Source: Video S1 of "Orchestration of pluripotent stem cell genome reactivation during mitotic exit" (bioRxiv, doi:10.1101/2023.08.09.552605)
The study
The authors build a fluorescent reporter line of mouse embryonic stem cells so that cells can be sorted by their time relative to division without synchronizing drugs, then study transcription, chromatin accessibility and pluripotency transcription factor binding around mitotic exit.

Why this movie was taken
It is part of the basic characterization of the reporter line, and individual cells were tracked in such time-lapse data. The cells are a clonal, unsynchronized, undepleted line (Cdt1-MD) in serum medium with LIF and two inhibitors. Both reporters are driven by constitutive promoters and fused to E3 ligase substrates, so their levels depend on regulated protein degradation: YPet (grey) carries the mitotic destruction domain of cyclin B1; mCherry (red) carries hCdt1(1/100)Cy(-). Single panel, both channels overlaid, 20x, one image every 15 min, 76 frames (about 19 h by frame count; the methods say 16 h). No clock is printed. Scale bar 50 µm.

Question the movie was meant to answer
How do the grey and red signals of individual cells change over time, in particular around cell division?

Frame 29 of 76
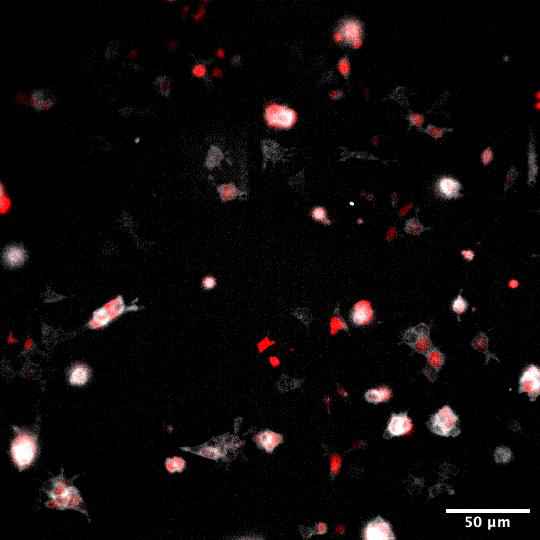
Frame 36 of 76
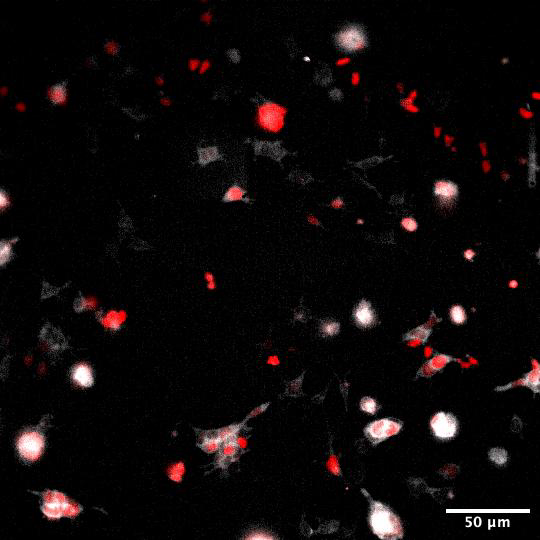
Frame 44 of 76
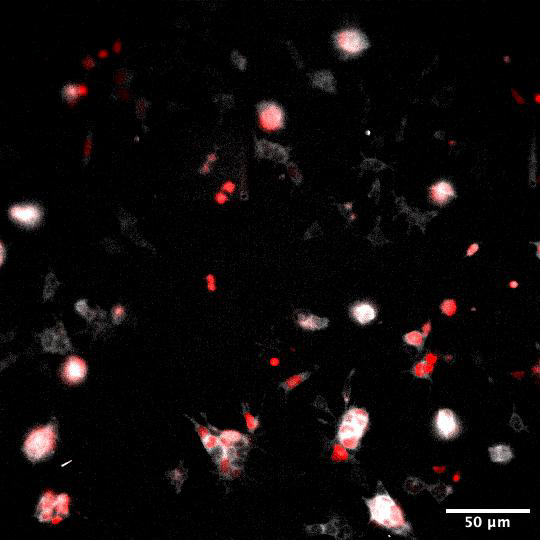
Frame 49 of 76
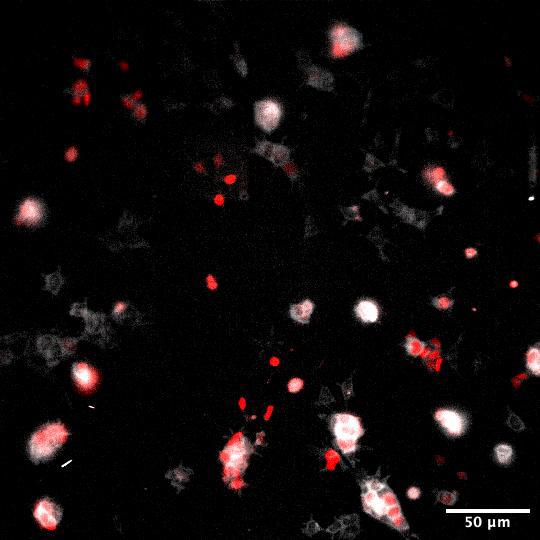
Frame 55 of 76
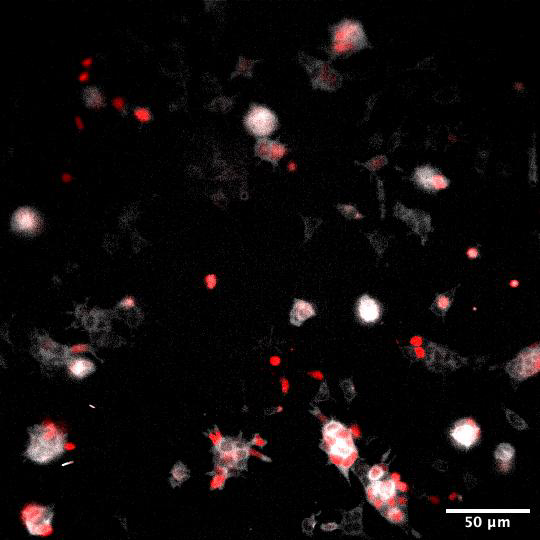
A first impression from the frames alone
A YPet-high cell turns Cdt1-only without visibly dividing, then regains YPet while keeping nuclear Cdt1: possible mitotic skipping or slippage. Seen: a compact YPet-bright cell becomes mixed around frame 35 and almost Cdt1-only by 39-43. It remains one round body instead of resolving into two daughters. From about 46-48 it spreads with one Cdt1-positive nucleus and faint cytoplasmic YPet-MD, and looks almost the same to frame 76, about 7 h later. YPet loss takes about 1-1.5 h, slower than at the clear divisions. Established: mitotic slippage, or premature APC/C-Cdh1 activation in damaged G2 cells, can destroy cyclin B1-type substrates without cytokinesis. Inference: this could be a cell that left G2/M undivided and then stalled with licensing factor present. The two daughters being stacked, with one lost, is the main alternative.

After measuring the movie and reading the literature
Apparent skipped division is probably overlapping daughter cells
One stem cell that seemed to leave mitosis without dividing lost its mitotic marker about as abruptly as 14 neighbours that visibly divided, and its later "one-nucleus cell" is really a small round body lying on flattened cell material that lacks the Cdt1 marker, so overlapping daughters fit best, although a failed division is not excluded because no daughters were seen to separate.

What cannot be shown comes first: no frame shows this cell's daughters separating, and there is no z-stack, DNA marker or raw data to settle it. The verdict is a weighing for one cell.

The first reader saw a YPet-bright cell turn Cdt1-only without dividing, then regain YPet around one Cdt1-positive nucleus, and suggested slippage or skipping. The outline is real: the body stays YPet-bright to frame 37, is red-dominated by 39-40, and does not resolve into two. Three details fail.

First, YPet loss is not slow. After one 15-min frame 45% is left, after two 35%. A search found 22 other sudden losses; 14 of 22 clearly give two daughters, with medians of 47% and 28.5%. The target is within both ranges, though on the slow side in the second interval. The search kept only fast events.

Second, the body is not simple. A blurred red lobe lies beneath it at frame 38; this could be an out-of-focus daughter or a bleb. Between frames 46 and 48 red halves, 2.25-2.5 h after YPet loss. The paper reports mCherry loss by about 2 h, so part of the object may be leaving G1 normally.

Third, the late star-shaped cell is a small ball, bright in both channels, on a flat sheet without red. The supposed Cdt1-positive nucleus is the ball. The footprint exceeds that of one single spread cell measured. Two dark, nucleus-like holes flank the ball in 5 of 11 frames; 5 of 11 gave only one, so the number of cells is open.

One resolved pair in the movie later merges into a single round body that keeps red to frame 76 while YPet rises from about 5k to 19k. So this appearance can follow a visible division.

Two measurements favour the first reader. Most other events resolve and this one does not. It was also compact for 7 frames before YPet loss, against 0-5 in the 14 divisions, as a delayed mitosis would be. However, it was compact for most of frames 1-19 too, so rounding may reflect weak attachment.

I put ordinary division with overlapping progeny at 72%, slippage or cytokinesis failure at 20%, and G2 skipping at 6%. Why the ball keeps Cdt1 is untested. The paper follows one sister after visible division and the parts I read do not mention this cell. Unequal sister fate is known in human ES cells (PMC4110749). Nothing is established as new.

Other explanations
(a) Passenger body: a small rounded cell or dead fragment attached to the mother became the ball, and the mother divided normally into the flat part. For: two holes plus a ball could be three bodies; composite look at frame 35. Against: no bright-YPet ball persists through frames 38-44 (core YPet falls to 48-77). About 20%, a sub-case inside the 72%.
(b) Mitotic slippage or cytokinesis failure giving one tetraploid or binucleate cell. For: no resolved daughters; compact for 7 frames before YPet loss against 0-5 in 14 divisions, compatible with a delayed mitosis; large red body (180-224 px against a median of about 102 for other round red bodies); two holes could be two nuclei of one cell. Against: YPet loss as abrupt as in normal division; retained red is in a separate ball, not in the sheet's dark holes; large red area equally expected of stacked daughters; the cell was also compact for most of frames 1-19. About 20%.
(c) Premature APC/C-Cdh1 activation in a damaged G2 cell (mitosis skipping). Against: abrupt loss from a rounded cell. No damage marker; untested. About 6%.
(d) Splice, duplicate frame, or global display or focus change. Against: frame differences and global intensities steady over frames 34-50. About 2%.

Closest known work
Source preprint 10.1101/2023.08.09.552605 (opened): same reporter and normal kinetics; nothing found on undivided cells or daughters retaining Cdt1.
PMC4110749 (passages opened): nearest for unequal fate; time-lapse of human ES cells where both, one or neither daughter survives, median death 8 h after division in normal cells. Differs: human, no cell-cycle reporter.
PMC4320234 (passages opened): Fucci2 mouse ES cells seen singly. Differs: Cdt1(30/120)/geminin reporters; the passages returned do not cover failed division.
PMC7098889 (abstract only): slippage with cyclin B1 degradation during prolonged arrest.
Left as new: nothing established; only an unresolved single event.

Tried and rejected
My first draft said no prolonged arrest was measurable, and that the cell at x 230, y 194 did not resolve. Checks corrected both: the target's compact phase is longer than in the 14 divisions, and that cell does resolve at frame 44. The strict run length in a check returned 0 for the target because frame 37 fails the shape test; the 7-frame run is 30-36 just before it, so I report this against my reading. Segmenting on the brighter channel hid the faint sheet; replaced by a low grey threshold. Dark-nucleus detection was noisy (1-4 minima per frame), so three bodies is not claimed. Red area cannot separate stacked daughters from a 4N nucleus.

